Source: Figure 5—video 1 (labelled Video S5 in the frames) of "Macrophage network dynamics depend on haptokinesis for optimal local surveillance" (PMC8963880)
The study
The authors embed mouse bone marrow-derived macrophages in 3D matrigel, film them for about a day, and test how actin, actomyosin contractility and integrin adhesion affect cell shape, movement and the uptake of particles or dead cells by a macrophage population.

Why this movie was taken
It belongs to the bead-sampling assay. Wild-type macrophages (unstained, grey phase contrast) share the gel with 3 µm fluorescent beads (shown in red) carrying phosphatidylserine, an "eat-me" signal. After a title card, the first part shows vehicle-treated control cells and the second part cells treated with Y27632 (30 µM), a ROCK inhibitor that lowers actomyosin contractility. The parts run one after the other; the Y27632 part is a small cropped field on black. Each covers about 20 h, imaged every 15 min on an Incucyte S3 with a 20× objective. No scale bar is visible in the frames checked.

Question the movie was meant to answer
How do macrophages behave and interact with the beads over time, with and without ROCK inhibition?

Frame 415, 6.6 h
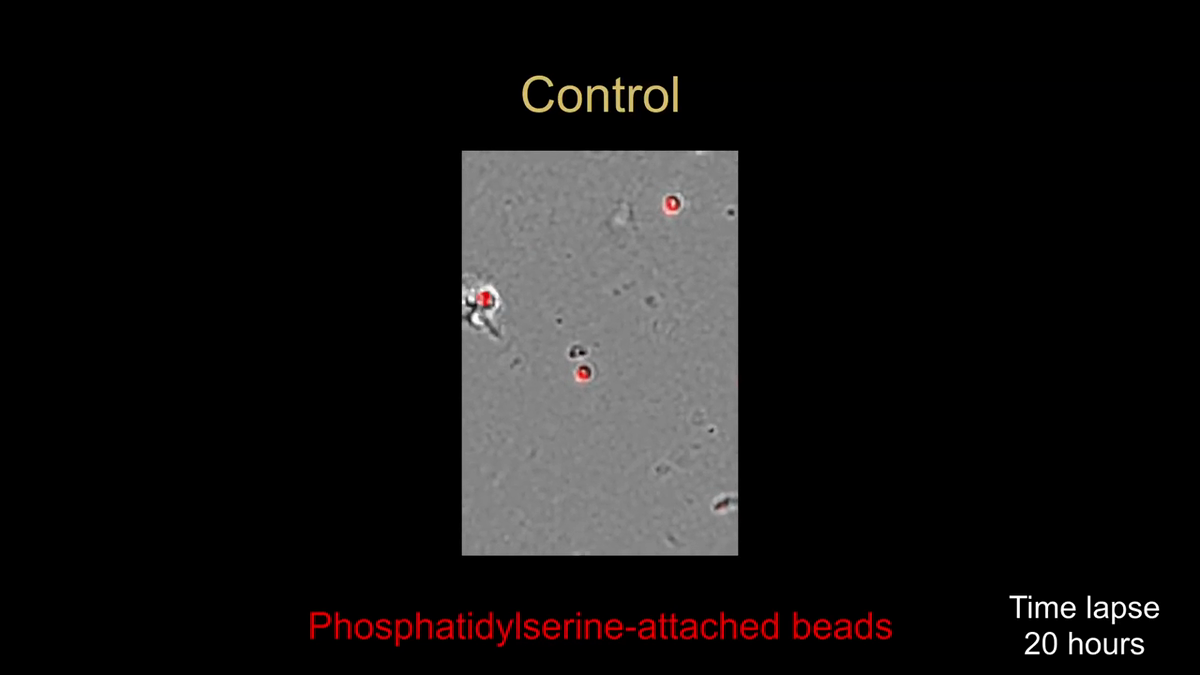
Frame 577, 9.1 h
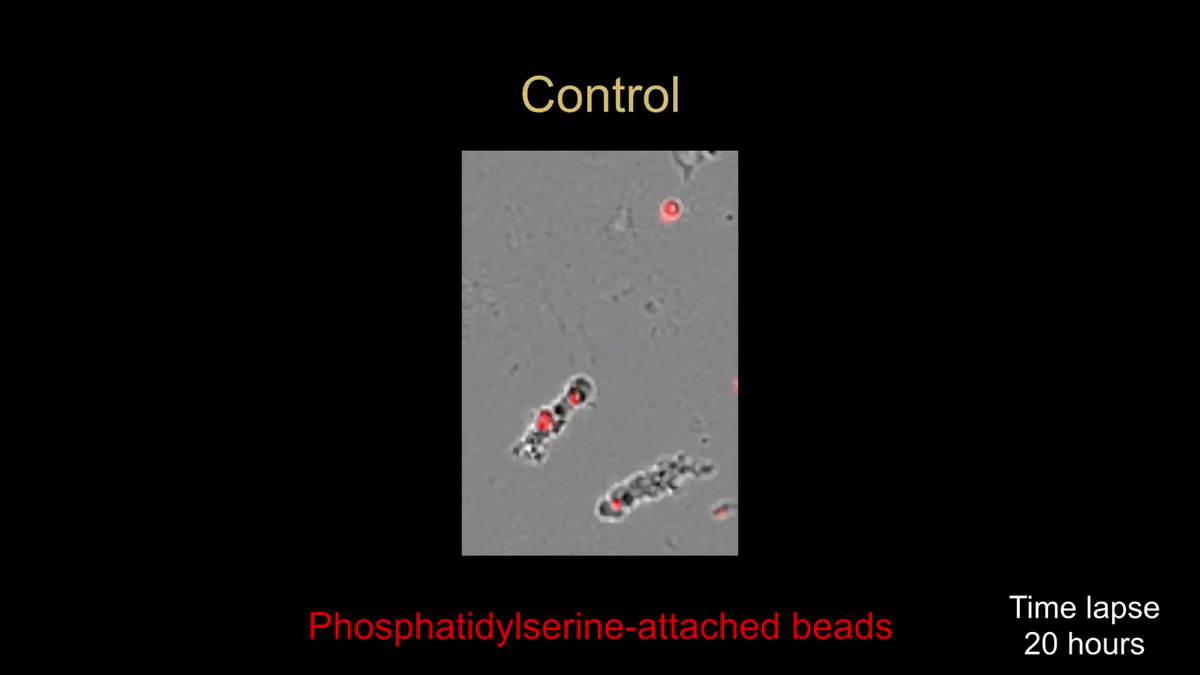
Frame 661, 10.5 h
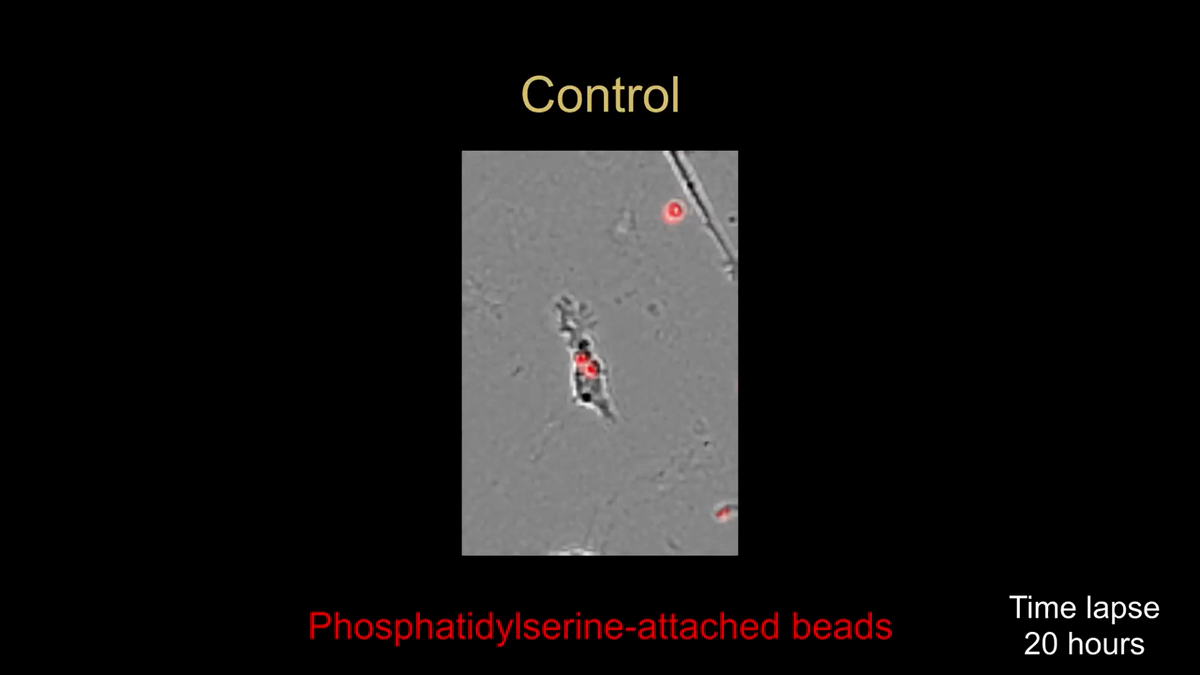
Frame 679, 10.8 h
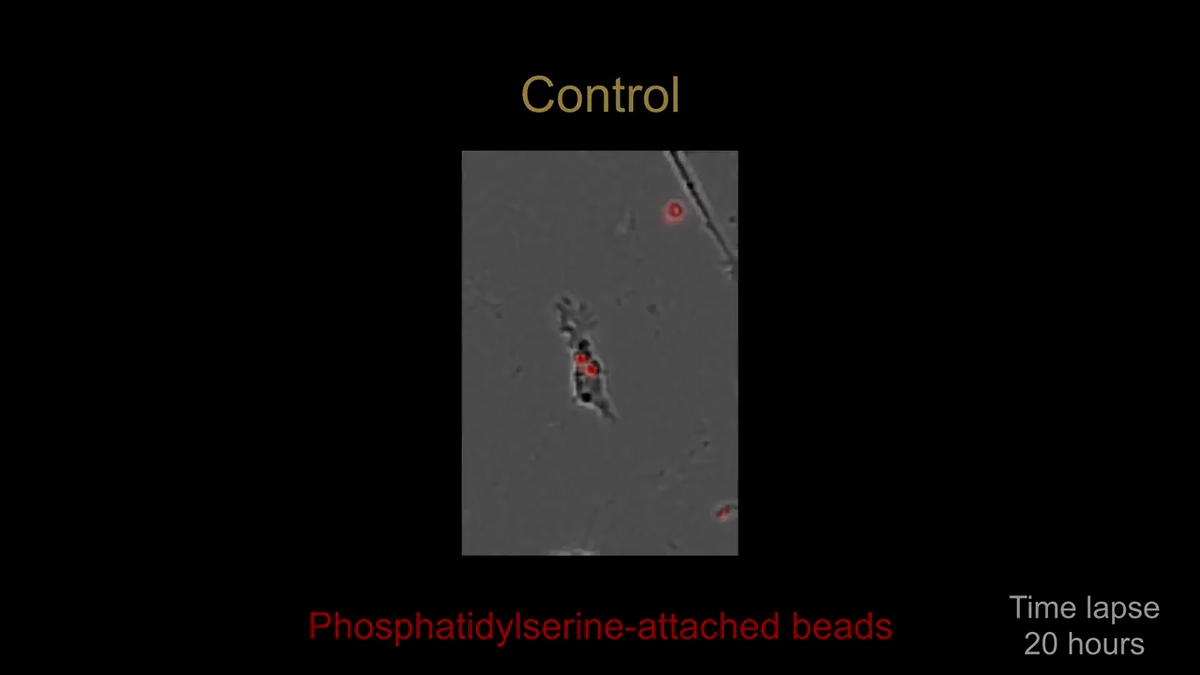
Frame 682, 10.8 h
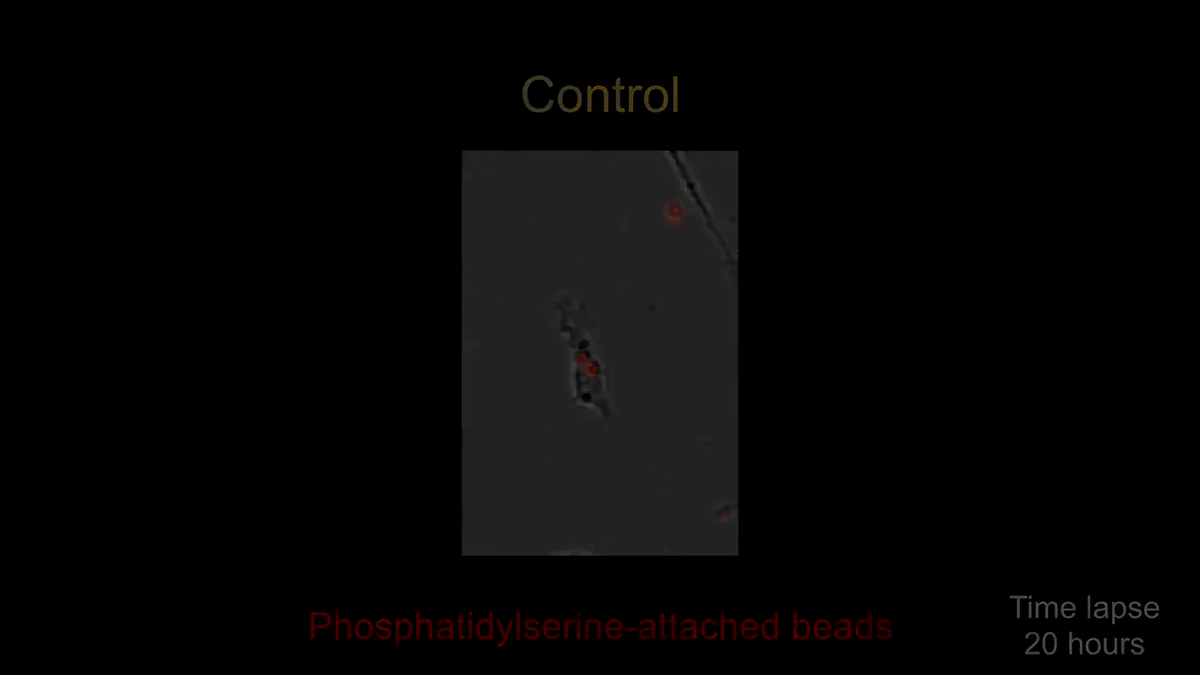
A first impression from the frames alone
Long-lived imprint where a control macrophage had been. After the macrophage leaves its starting site, a faint wedge-shaped mark stays there. It recurs from about 5.1 h to the held final image, roughly 12 h of recording if labels are scaled to 20 h. It was not evident beside the cell in the opening image. The notes mention a veil left at 4.0 h but not that a mark persists at the site. It could be a cavity or plastically deformed matrix, proteolysed gel, or membrane left behind. Vacated sites in the Y27632 field look cleaner by comparison, and the line left at 19.4 h is gone by 20.0 h. This raises the guess that lasting matrix remodelling depends on contractility.

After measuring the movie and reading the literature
Faint lasting mark where one macrophage sat
In one control field, a faint fixed mark about 8 by 5 micrometres stayed for at least 13 hours where one macrophage had first sat in the gel; what it is made of is unknown, and nothing here shows that it depends on cell contraction.

First, what was not or could not be tested. The site was never seen before the cell, since the macrophage covers it from the first image. No matrix label, membrane dye or protease inhibitor exists in the movies, so material and mechanism are untested. The test for repeats came out against a common effect: 0 of 53 testable wild-type start objects in two types of movie, some of them not macrophages, gave a mark of comparable strength, although 8 of 53 passed a looser test that later cells contaminate and that underdetects strong marks.

What is seen is one mark at one site. The control macrophage steps off its starting spot and has left for good by about 6.5 h. A bright core with dark flanks then stays fixed to the gel in 54 of 54 recorded images, about 13 h, at 0.93-0.98 correlation with its own template, where most empty patches reach 0.26-0.41. Nine images outside the template give 0.94-0.97. It is visible by eye from about 4 h, but the correlation there is only 0.03-0.15. The authors' own panels show it without comment, so it is not a movie-compression effect.

A double line where the upper process had lain is mostly gone by 6.5 h, with an uneven course. In this one cell the body site kept its change longer.

That the mark is an imprint in the gel is inference. Cells are mixed in before the gel sets for 30 min, so a cast cavity is possible, and widening or proteolysis could add to it. One neutrophil's place in Fig 7 video 2 keeps a faint ring, but a second ring there has no seen source, and two eaten beads in the control field left nothing obvious. Cells are also spun down and mostly move low in the gel, so residue on or near the well bottom is a live rival, as is a defect hidden beneath the cell.

The contractility guess is not supported. There is one field per condition. A hand-chosen vacated Y27632 spot shows a faint patch at 3.1 times null, yet flat gel nearby correlates almost as well over time, and the other testable Y27632 start site fails. Neither presence nor absence under Y27632 is shown.

The nearest work opened reports lasting channels and densified matrix left by cancer cells in plastic gels; Matrigel tunnelling by mouse marrow myeloid cells is also known. What is left as new is one followed macrophage example of unknown material.

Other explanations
1) Membrane, debris or adhesive residue left by the cell, in the gel or on the well bottom (about 25%). For: a veil is seen as it leaves; cells are spun down and most move in the lower part of the gel. Against: unchanged shape for 13 h; no dye, so not excluded. 2) Pre-existing gel defect or out-of-focus object under the cell (about 23%). For: site covered at the first image; static debris is common here; only one such site. Against: it lies under the cell body and meets the process line. 3) Compression or frame-repeat ghost (about 2%). Against: 54 recorded images, drift-following, and present in printed panels. 4) Contractility-dependent remodelling (below 5% on this evidence): 1 control and 1 Y27632 field. A hand-chosen vacated spot in the Y27632 field gives 3.1x null, split-half 0.86, null median 0.64; its epochs correlate 0.93, 0.78, 0.84, but nearby flat gel gives 0.59 median and 0.78 at the 95th percentile. The other testable Y27632 start site fails on correlation (0.36). So a Y27632 imprint is neither shown nor excluded, and its absence is not shown either.

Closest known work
Nearest: PMC6175826 (opened). Cancer cells in plastic alginate/basement-membrane gels leave lasting channels, still there 3 h after cell lysis, and densified matrix where protrusions formerly extended. Same: gel change outlasting the cell. Differs: cancer cells, labelled synthetic matrix, mechanism tested. PMC3578809 (opened): mouse bone marrow CX3CR1+ cells tunnel in Matrigel with protease activity and Rho signalling. Same: marrow myeloid cells, Matrigel. Differs: 5-day assay, no vacated site followed. PMC5936769, PMC8115330, PMC8130409 (search openings only): protease-dependent myeloid migration, podosome degradation. Left as new: at most one followed example of a macrophage site in matrigel, of unknown material.

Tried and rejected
Pixelwise texture comparison of visited and never-visited gel: L-E RMS 2.73 v 1.63 control field, 1.46 v 1.19 Y27632, 1.59 v 1.16 Fig 1 video 1, 1.88 v 1.88 Itgb1-/- bead field; cell edges and unequal averaging inflate it, so it proves neither imprints nor a drug or integrin effect. Per-site test (pass = SD above 97.5% of null and split-half above 0.6): wild type 5 of 36 in Fig 1 video 1, 0 of 4 in Fig 1 video 2, 3 of 13 in Fig 7 video 2; Itgb1-/- 2 of 4, one at 4.3x but beside a cell edge; one Fig 1 video 2 wild-type site at 4.5x fails on correlation (0.44). Chance alone would give about 1-2 of 53, but passes are contaminated by later cells by eye. The test used only 14 free images at the control mark because the mark itself counts as active. A possible second control mark at the left edge (SD 5.1 before, 9.0 at n62, 6.2 at n78) fades and is not counted. First FFT call failed and was replaced. A right-edge strip of the control field was not analysed.

